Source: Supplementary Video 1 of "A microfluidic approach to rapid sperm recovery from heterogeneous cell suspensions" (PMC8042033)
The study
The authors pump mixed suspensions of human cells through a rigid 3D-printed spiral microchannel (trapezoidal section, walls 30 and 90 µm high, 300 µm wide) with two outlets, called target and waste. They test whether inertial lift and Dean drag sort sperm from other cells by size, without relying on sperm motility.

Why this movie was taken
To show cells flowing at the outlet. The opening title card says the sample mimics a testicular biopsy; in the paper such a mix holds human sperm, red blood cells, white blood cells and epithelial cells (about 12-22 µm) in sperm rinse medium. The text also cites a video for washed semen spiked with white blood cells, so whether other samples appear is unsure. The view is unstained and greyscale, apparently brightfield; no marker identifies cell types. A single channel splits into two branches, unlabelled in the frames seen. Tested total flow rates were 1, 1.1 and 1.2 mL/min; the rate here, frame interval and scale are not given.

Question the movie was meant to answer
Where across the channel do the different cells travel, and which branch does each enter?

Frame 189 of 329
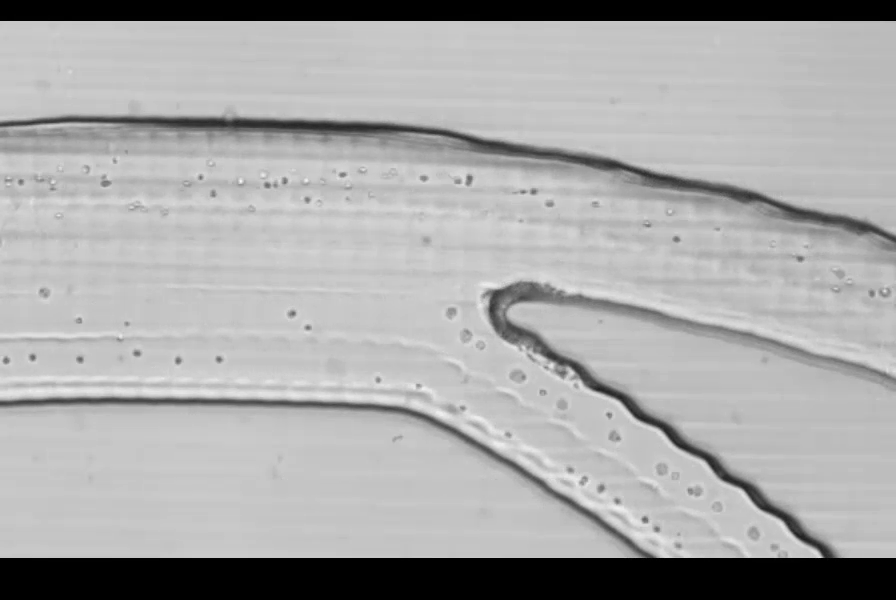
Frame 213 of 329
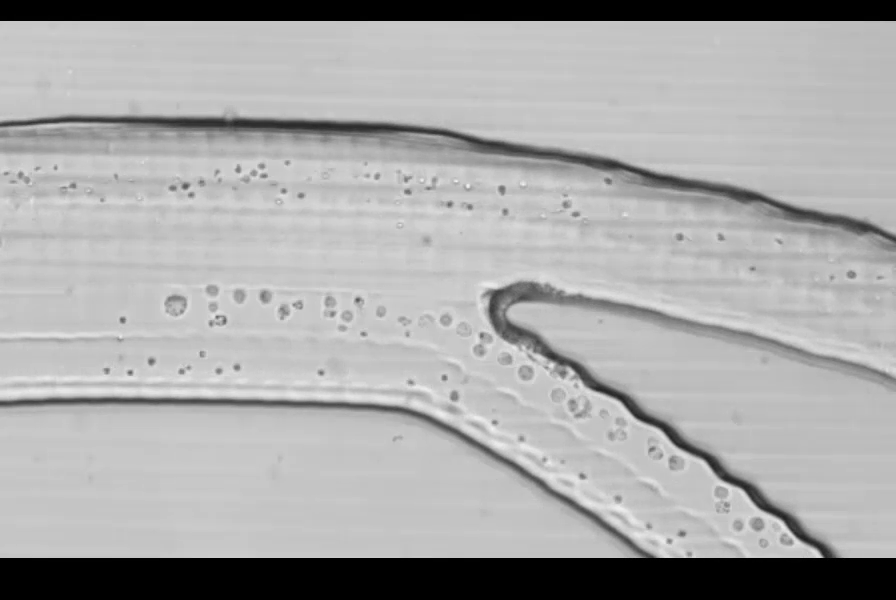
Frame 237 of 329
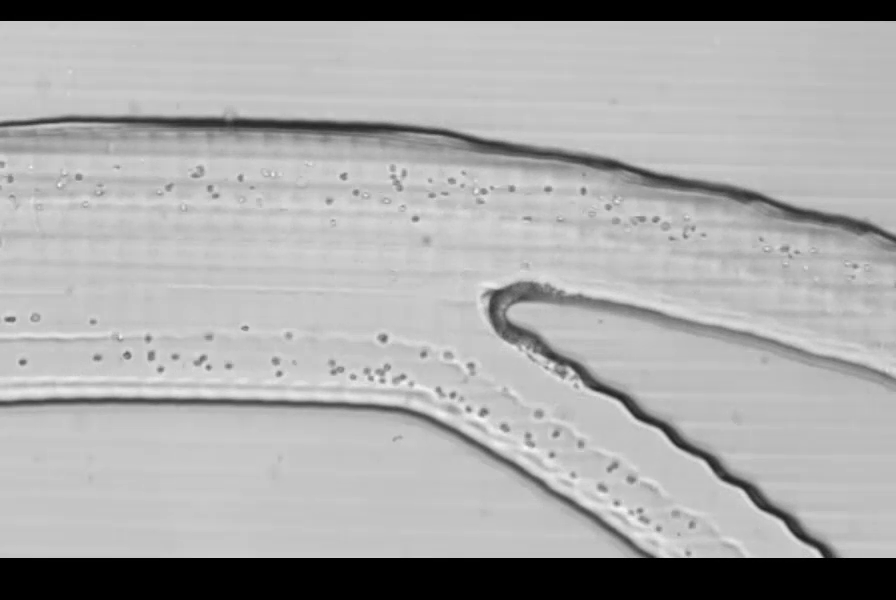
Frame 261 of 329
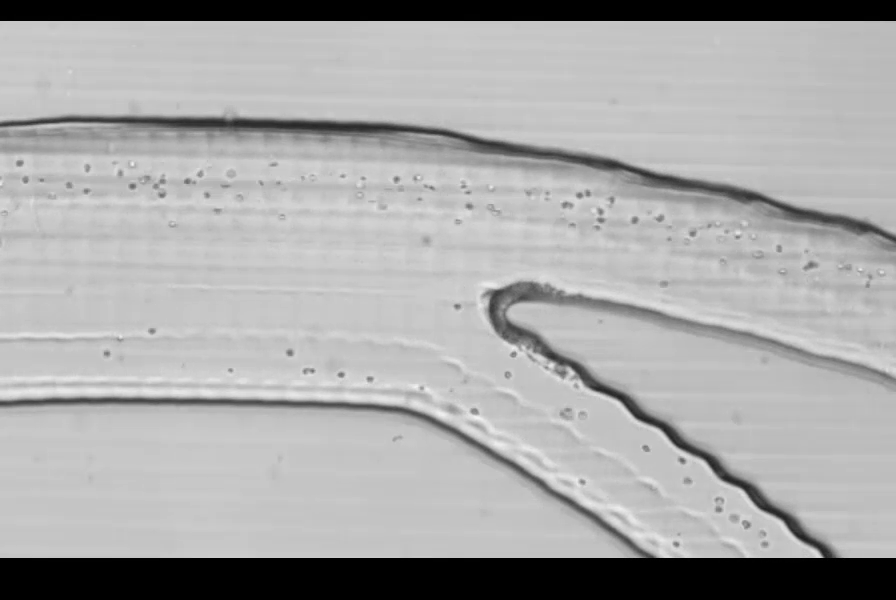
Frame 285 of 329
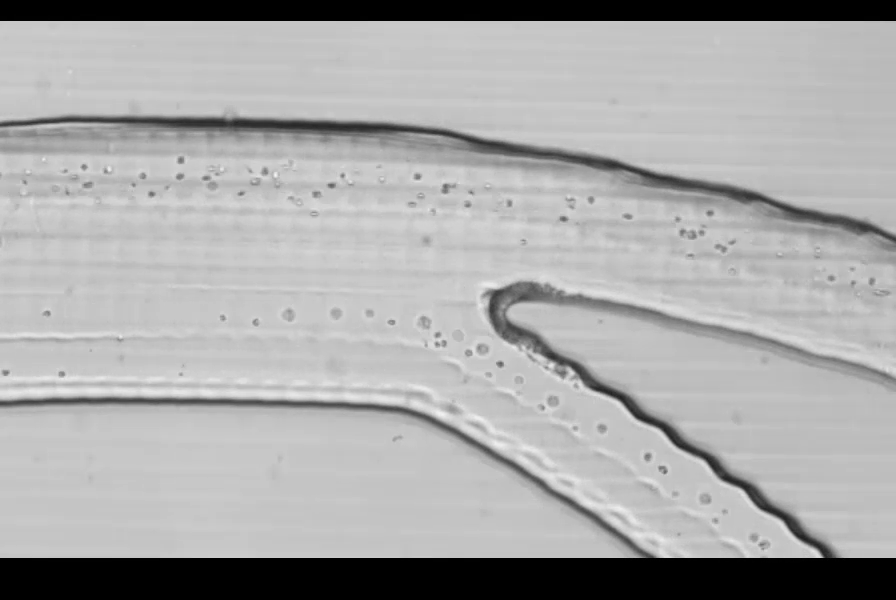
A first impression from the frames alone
Cells of similar apparent size occupy two lanes on opposite sides of the large-cell lane. Seen: small, uniform, round dark cells run closest to the presumed inner wall (clear at 181, 230-237, 301-309). Larger cells run farther in. Dark bodies of about the same apparent width also travel in the group near the opposite wall. Known: simple inertial-Dean sorting places cells mainly by size, larger ones toward the inner wall. Inference: size alone does not explain one apparent size ending in two lanes. Possible causes are rigidity or shape (round white cells against discoid, tilting red cells or sperm heads), two stable positions for one cell type, or large cells being kept out of the shallow side. If the wall row is a real cell class, the device may be sorting by shape or deformability as well as size.

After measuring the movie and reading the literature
Similar small cells ride two separate lanes
Small round dark cells of the same measured size, probably red blood cells, travel in two lanes on either side of a lane of larger cells, and the source paper already draws, plots and discusses this double band.

The first reader saw small dark cells in two lanes with larger cells between, and asked how one apparent size could end in two places. Only one movie exists and no marker names the cells, so identity rests on the authors' labels and on size.

The observation holds, for a subset. Bodies upstream of the split form three groups with nearly empty gaps. In 20 frames spaced so that wall-row cells are not counted twice, 97 round dark bodies in the outer group and 90 in the wall row differ by -0.04 pixel (-0.14 to 0.07); three other samplings agree. The large lane stands out by 1.5 pixels under the same measurement, and artificial discs show that a one-pixel difference would have been detected at equal focus. If the channel is 300 µm wide, these bodies are about 7 µm across, red-cell size.

Three measurements limit this. The matched outer bodies are 4-8 grey levels fainter. In the wider outer group 82 of 340 bodies are smaller than 5.8 pixels, against 7 of 155 in the row. And 31% are elongated, against 9%. So the outer group is mixed, as expected if sperm travel there.

The source paper already reports this. Fig. 3F shows and names the three bands: sperm with red cells, then white and epithelial cells, then a red-cell band nearest the inner wall. Fig. 1 draws the same order, and red cells are labelled in both collected fractions. With sperm and leukaemia cells but no added red cells, Fig. 5A shows no strong inner-wall band. The text calls it a double band and suggests competing inertial and viscous forces on cells of red-cell size.

The interpretation is partly supported. Two positions for one cell type, one of the reader's options, is the authors' account. Shape or stiffness sorting is not required, because rigid 5 µm beads also split in this chip. It is not excluded: by eye, the inner bead band at 1.1 mL/min lies farther from the wall than this row, and the movie's flow rate is unknown. The cause was not tested here.

Elsewhere, 5 µm beads took two paths at low flow in a trapezoidal glass spiral (PMC6187241), and cells of matched size were placed by deformability in another spiral, with small nuclei nearer the inner wall than larger cells (PMC7383897). Phenomenon and alternative mechanism are both known. I score it low: real, correctly seen, and already published in this paper.

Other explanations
1. Shape or deformability decides the lane within one size class. For: reported at matched size in another spiral (PMC7383897); contrast differs between lanes. Against: rigid beads also split. The elongated excess in the outer group is expected from sperm. Needed test, not possible here: fixed against fresh red cells. About 15% as a contributor.
2. The wall row, or the outer subset, is another cell type of equal size (small lymphocytes, or blurred sperm heads). For: contrast difference; discs of 3-5 px are compressed towards 5.1-6.2 px, so some small heads may pass as larger. Against: authors name RBC in both bands; RBC visible in both fractions. About 12%.
3. Large cells kept out of the shallow side. May help explain why large cells are not nearest the wall; does not explain the second small-cell lane. The short wall is 30 µm, cells 12-22 µm. About 15% as a contributor; not tested.
4. Measurement artefact. Repeats removed; artificial discs show a 1 px difference would be detected at equal focus. Unequal focus or blur remains possible. About 5%.
The rivals are not mutually exclusive.

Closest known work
Nearest: PMC8042033 (source, opened): same observation, same cell assignment, same type of bead test. Nothing is left as new except per-cell size numbers.
PMC6187241 (opened, passages): trapezoidal glass spiral. Same: 5 µm particles on two paths at low flow, merging near the outer wall above about 1 mL/min. Differs: beads, larger channel.
PMC7383897 (opened, passages): 30 x 170 µm spiral. Same: small nuclei nearer the inner wall than larger cells; one size may take different positions. Differs: cause given as deformability, in red cells made in culture.
PMC8913683, PMC12113712 (not opened, search listing only): sperm or spermatid inertial sorting.

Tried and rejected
Threshold segmentation merged neighbours and inflated sizes; replaced by half-maximum sizing. Outer-group speed from nearest-frame displacement gave no clear peak, so flux per lane was not estimated and the paper's 76% RBC removal was not tested; it also means repeat counting is excluded for the wall row by measured speed but for the outer group only by assuming it is not much slower. The first block bootstrap used detections, not separate cells; repeated on spaced frames. Bead band positions were judged by eye, as figures are not in the sandbox. No other movies exist.

